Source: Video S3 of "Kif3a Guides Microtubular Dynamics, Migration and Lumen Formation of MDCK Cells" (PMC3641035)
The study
The authors use MDCK cells (dog kidney epithelium) carrying a tetracycline-inducible shRNA against Kif3a, a subunit of a microtubule plus-end directed motor, and test what Kif3a does outside cilia, in cell migration, microtubule behaviour and formation of multicellular structures.

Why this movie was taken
To follow microtubule growth in living cells at a wound margin. A confluent layer was scratched and migrating cells were filmed six hours later. Eb1-YFP (shown in white) marks the tips of growing microtubules as small moving spots. Left panel: no tetracycline (-Tet, Kif3a present). Right panel: with tetracycline (+Tet, Kif3a depleted). Tetracycline also switches on a GFP reporter from the shRNA vector, which might add to the general brightness on the right; the paper does not say so for this movie. Inverted microscope, 100x oil objective. Printed clock 0 to 38 s, 16 frames, so about 2.5 s apart. Scale bar 10 µm.

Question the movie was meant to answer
How do Eb1 spots move near the leading edge of migrating cells, and does this differ with and without Kif3a?

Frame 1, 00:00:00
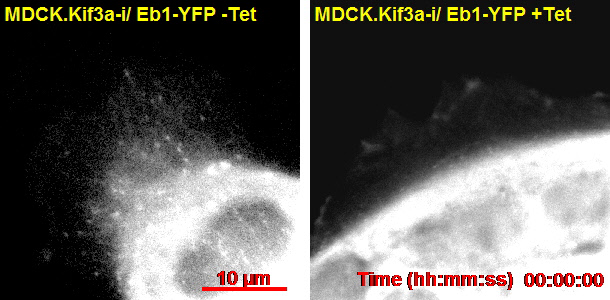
Each of these wound-edge MDCK cells has spread a thin lamella into the scratch, while microtubules grow from the cell body toward its margin, supporting polarity and delivering cargo. Eb1 binds the freshly added tubulin at a growing plus end and leaves within seconds as that lattice matures, so a spot marks a microtubule that is elongating now; when growth stops, the spot fades. Kif3a is part of kinesin-2, a motor that walks toward plus ends. In other work it binds APC as a cargo (PMC12551710), and APC also acts at microtubule tips, so losing the motor could plausibly alter how the tips grow or behave near the cell edge.

In the Kif3a-containing cell, discrete Eb1 spots are scattered through the lamella, one near its outer limit, so growing ends probably already reach close to the front. Unbound Eb1-YFP fills the thick cell body and largely masks tips there, with the nuclei darker. The depleted cell also has a thin lamella, with brighter patches along its irregular edge that look like ruffles or folds. Its only candidate Eb1 spots are a few faint ones hugging the rim of the cell body, with none clear farther out. That is not yet evidence of fewer growing microtubules, because strong cell-body signal, possibly including reporter GFP, may hide them. Direction and speed need later frames.

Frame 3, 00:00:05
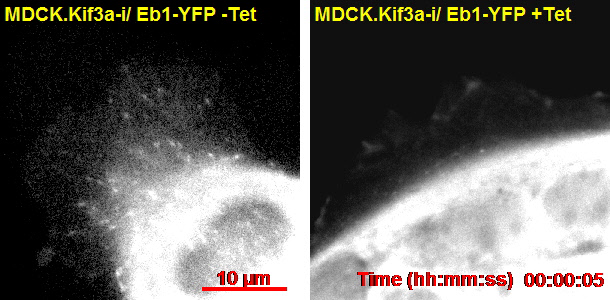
In the Kif3a-containing cell, microtubules are elongating outward through the lamella. One Eb1 spot on the far side moves toward the front by about 1 µm in the first 2.5 s, 0.4 µm/s, within the usual range for growing plus ends in animal cells, then dims; the bright spot ahead of it at 5 s lies about 1 µm off its line and is probably another microtubule. The outermost tip noted earlier advances about 1 µm toward the edge by 2 s, then its spot is nearly gone by 5 s. That microtubule probably paused or began to shrink near the edge, although loss of focus could also dim it. Elsewhere in the lamella and along the side of the cell body, spots shift or are replaced, so growth continues at many ends.

In the Kif3a-depleted cell, plus ends are growing too, but along the rim of the cell body. At least four faint spots within about 1.5 µm of that rim move parallel to it, by 0.7 to 1 µm in 5 s (0.15 to 0.2 µm/s), three one way and one the other. None can be followed into the outer lamella. The edge patches stay in place, which fits ruffles or folds better than growing tips. A difference in growth direction is a possibility, from one cell of each kind.

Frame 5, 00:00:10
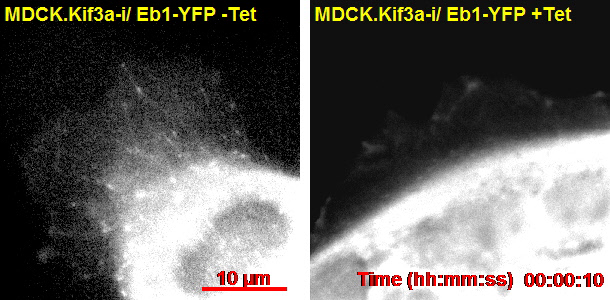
Near the front of the Kif3a-containing cell, microtubules are extending outward and several growth runs look close to ending. Three Eb1 spots advance about 1.1 to 1.5 µm in 5 s, or 0.2 to 0.3 µm/s. Two dim as they go, so those ends may be slowing or stopping growth, although a tip leaving focus would look similar. The third stays bright and stretches into a comet, with a faint line running ahead to a small spot in the outer lamella, close to where the outermost tip faded earlier. That line may be an older microtubule weakly decorated by Eb1-YFP and guiding the new one, with its own end growing again, but I cannot confirm it. Short streaks nearer the cell body point roughly the same way, fitting a network aligned toward the front.

In the Kif3a-depleted cell, the faint tips beside the cell body keep growing along its rim rather than out into the lamella. One moves about 0.9 µm in 5 s (0.2 µm/s), nearly parallel to the rim, and others nearby run the same way while one runs opposite. Their speed therefore looks similar to the Kif3a-containing cell; it is the direction that differs. The edge patches barely move.

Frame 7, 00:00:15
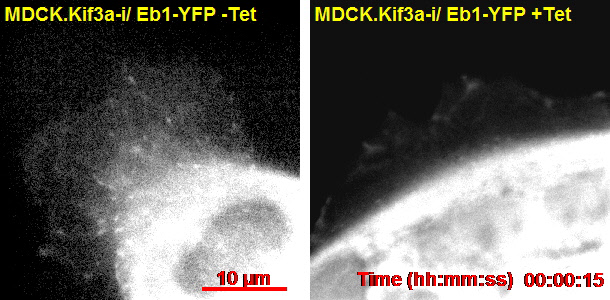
In the Kif3a-containing cell, microtubules keep polymerising toward the front at a fairly steady rate. The bright comet near the front advances about 1.5 µm in 5 s (0.3 µm/s), up the faint line noted ahead of it. This fits growth along an existing microtubule, although the line has faded and could instead have been a trace of an earlier growing tip. A second tip, midway through the lamella, also covers about 1.6 µm, with similar steps in each half of the interval, so I see no sign of stalling there.

Growth is less uniform along the flank: the outermost spot vanishes by 15 s while one behind it creeps forward about 0.6 µm. The first end has probably paused or begun shrinking, or left focus. Such turnover would let microtubules repeatedly explore the edge.

In the Kif3a-depleted cell, growth continues at a comparable pace along the rim of the cell body. The tip followed earlier covers another 1.3 µm or so (0.25 µm/s), and several spots stand in file close to the rim by 15 s. All stay within about 2 µm of it, so these microtubules appear to bend along the body instead of entering the thin lamella. Outside them, the edge patches change little.

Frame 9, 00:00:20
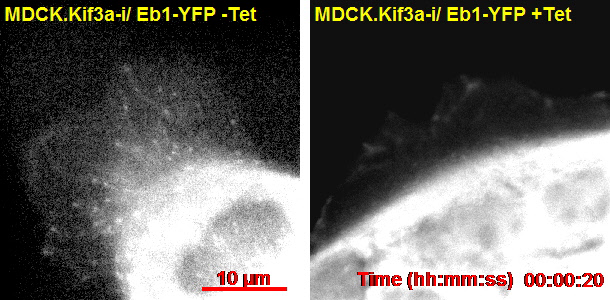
In the Kif3a-containing cell, several microtubules keep growing toward the front, some apparently along shared paths. The leading comet advances another 1.2 µm or so in 5 s, mostly in the first half, and is faint by 20 s, so this end is probably slowing as it nears the edge. A second tip appears about 2.5 µm behind it on nearly the same line by 17 s, then dims. This adds some support for the idea of a shared track or bundle, although two separate microtubules could simply run parallel. The mid-lamella tip grows steadily, about 1.1 µm (0.2 µm/s), somewhat slower than before.

Along the flank, two tips in file extend outward by roughly 0.8 and 1.2 µm, while an end farther out barely moves. More spots are visible by 20 s, from new growth or slightly better focus.

In the Kif3a-depleted cell, tips still run along the rim of the cell body. One that has been growing since about 7 s has now covered roughly 3 µm at 0.24 µm/s without leaving the rim, while another heads the opposite way. A new tip appears by 17 s within about 0.5 µm of the path an earlier one took, so microtubules may share tracks here as well, only laid along the body instead of toward the front. The edge patches stay nearly in place.

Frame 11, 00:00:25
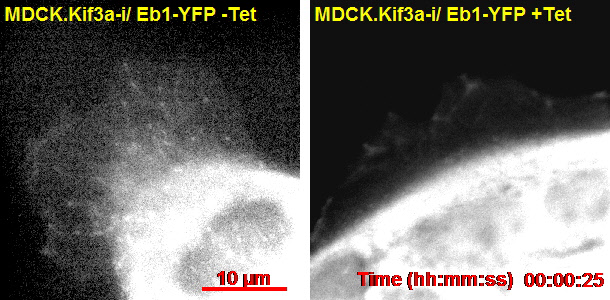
In the Kif3a-containing cell, microtubules near the front are still growing, but more slowly than before. The leading tip advances only about 0.5 µm in 5 s (0.1 µm/s) and fades to a weak spot, consistent with growth slowing close to the edge, perhaps from mechanical resistance or local regulatory proteins. Behind it, the second tip brightens into a streak and moves about 0.7 µm along nearly the same path, so its earlier dimming did not mark the end of growth. Its continued following strengthens the case for a shared track or bundle, without proving contact. The mid-lamella tip keeps its pace at roughly 0.2 µm/s, so the slowing is not uniform.

Along the flank, one tip creeps outward while an outer spot stays put. Many spots look weaker by 25 s, but slight defocus or bleaching could explain this as well as reduced growth.

In the Kif3a-depleted cell, tips keep extending parallel to the rim of the cell body at about 0.2 µm/s. One lies about 2 µm out from the rim, the farthest I can follow, and it too moves along the rim rather than toward the edge, so distance from the thick body does not by itself restore outward growth. One edge patch has crept inward about 0.4 µm since the start, which could be slow retraction or rearward flow of the lamella; the others hold.

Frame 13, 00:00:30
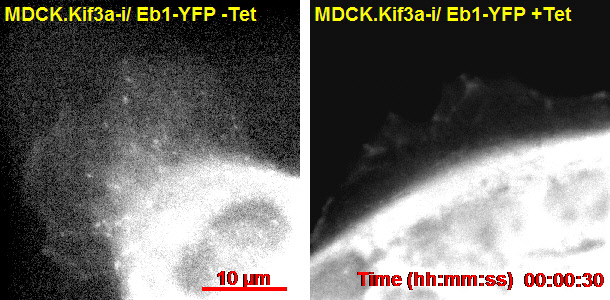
In the Kif3a-containing cell, growth continues at many plus ends, but their fates differ. The leading tip stays faint and hardly advances, so this end has probably nearly stopped close to the edge. The second tip becomes a compact bright spot and moves about 0.9 µm outward in 5 s (0.2 µm/s), still heading toward the leader's position. A third, just behind, also brightens but creeps only about 0.4 µm, so a strong Eb1 spot need not mean fast growth; it follows the line another tip took 20 s earlier, a second sign that paths are reused.

The mid-lamella tip followed since 10 s is lost by 28 s. On the far side of the lamella, one tip advances about 0.6 µm by 28 s, then is nearly gone by 30 s, consistent with growth ending abruptly or the tip leaving focus. New spots show up deeper in the lamella and beside the cell body. This recovery makes bleaching alone an unlikely cause of the dip at 25 s, although rising background grain does make faint tips harder to see than at the start.

In the Kif3a-depleted cell, growing ends still run along the rim of the cell body; one advances about 0.8 µm in 5 s (0.16 µm/s) in the path of an earlier tip. None is seen crossing to the edge, where the patches change little.

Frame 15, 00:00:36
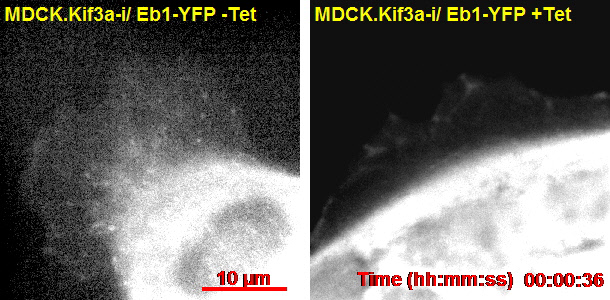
In the Kif3a-containing cell, visible growth shifts away from the leading group of microtubules and toward other parts of the lamella. The leading tip is lost by 33 s. The second dims almost to background by 33 s with little advance, about 2 µm short of where the leader stalled, and is gone by 36 s. The third still moves about 0.5 µm (roughly 0.2 µm/s) by 33 s, then dims at that spot. A bright mid-lamella tip also vanishes. These ends have probably paused or begun shrinking as their Eb1-binding lattice matured. Bleaching and slight defocus may contribute, but sharp spots elsewhere make them unlikely to be the whole cause.

On the far side of the lamella, an end continues outward while two new spots stand out by 36 s, one close to the cell body and one farther forward. They could be regrowth, new microtubules or tips entering focus. Along the flank, one tip brightens with little movement, so growth there is slow.

In the Kif3a-depleted cell, the tips along the rim of the cell body are now fainter and harder to follow, though a few weak ones still seem to move parallel to it at about 0.2 µm/s. Bleaching is as likely as reduced growth. The edge patches persist.

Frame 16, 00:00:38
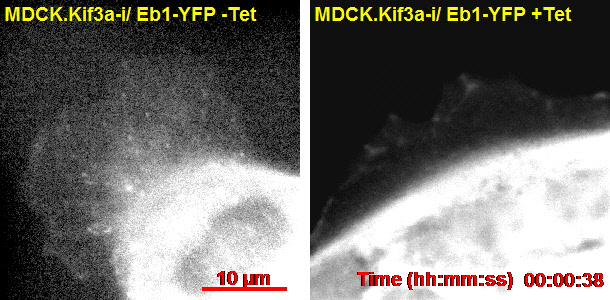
In the Kif3a-containing cell, microtubule ends keep turning over across the lamella, with new spots replacing lost ones rather than a clear rise in growth. A very bright spot appears beside the cell body and others midway out and farther forward. The bright spot could be a tip emerging from the thick cell body or several overlapping tips. Because these spots appear in one step, with nothing visible behind them, better focus may contribute. One mid-lamella spot seems to advance about 0.5 µm in 2.5 s (0.2 µm/s), while a flank tip creeps about 0.3 µm. On the far side, the spot close to the cell body at 36 s is gone or much weaker, so that growth run was brief or left focus. The third tip of the leading group is still faintly present where it stalled.

In the Kif3a-depleted cell, only weak traces of tips remain along the rim of the cell body, and the edge patches persist, one having crept about 0.6 µm inward since the start. Over 38 s, the control shows mostly outward, uneven growth at roughly 0.1 to 0.3 µm/s, reaching 0.4 µm/s in single steps, with frequent endings near the front. In the depleted cell, tips grow at about 0.2 µm/s, so not visibly slower, but parallel to the rim and close to it. With one field per condition, this suggests misdirected growth without proving that Kif3a loss causes it.

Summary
These cells send microtubules from the body toward a thin lamella, and Eb1-YFP marks only elongating ends, so each spot reports a growth run. In the Kif3a-containing cell, tips moved mainly outward at roughly 0.1 to 0.3 µm/s, with single steps near 0.4. A comet advanced at 0.2 to 0.3 µm/s between 5 and 20 s, slowed near the front by 25 s and was lost by 33 s. A second tip followed nearly the same path from 17 s, was almost gone by 33 s and gone by 36 s. Other ends crept, held position or vanished, while new spots appeared, including a very bright one beside the cell body at 38 s. These ends probably switched between growth, pause and shrinkage, although tips may also have moved through focus, and rising background grain, probably from bleaching, hides faint ones late on. In the Kif3a-depleted cell, faint tips also grew, at about 0.2 µm/s, but they ran along the rim of the cell body, nearly all within 2 µm of it, most in one direction and a few in the other. The lamella stayed extended, with one edge patch creeping inward about 0.6 µm in 38 s.

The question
The movie answers this in part. With Kif3a, Eb1 spots move mostly outward, unevenly, and often disappear near the edge: 11 of 14 tips followed for at least 7 s headed within 45° of straight outward. Without Kif3a, all 11 such tips moved nearly parallel to the cell-body rim, at 0.16 to 0.24 µm/s, best seen from 0 to 30 s. So growth is not visibly slower; its direction differs, and no tip could be followed into the outer lamella. Most artificial comets of similar brightness added there were detectable, so brightness alone is a poor explanation, though fainter tips could be missed. The tubulin movie of the same cell line points the same way: microtubules near the margin lie mainly along it after depletion and more outward without. Still, one field per condition, differing in cell shape and perhaps focal height, cannot establish a Kif3a effect or compare how long growth lasts.

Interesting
1. Growth direction differs but speed does not (0 to 30 s). Kif3a may help steer or hold growing ends at the front, perhaps through cargo at their tips; a straight, broad cell margin could also bend microtubules along it. Sure of the directions here, low confidence in the cause. Test: measure tip angle to the edge in many cells of matched shape, with re-expressed Kif3a.

2. Successive tips use nearly one path (leading pair 17 to 33 s; other lamella and flank lines; the depleted cell's rim from 17 s). Microtubules may grow along an older microtubule or bundle, repeatedly supplying one place. Moderately sure of shared lines, unsure of contact. Test: image Eb1 with labelled tubulin, with and without Kif3a.

3. The leading tip slows and fades before the edge, while a mid-lamella tip keeps its pace (20 to 25 s). Actin flow, resistance or local regulators may restrain growth at the front. Low to moderate confidence. Test: measure tip speed against distance from the edge with labelled actin, then perturb actin flow.

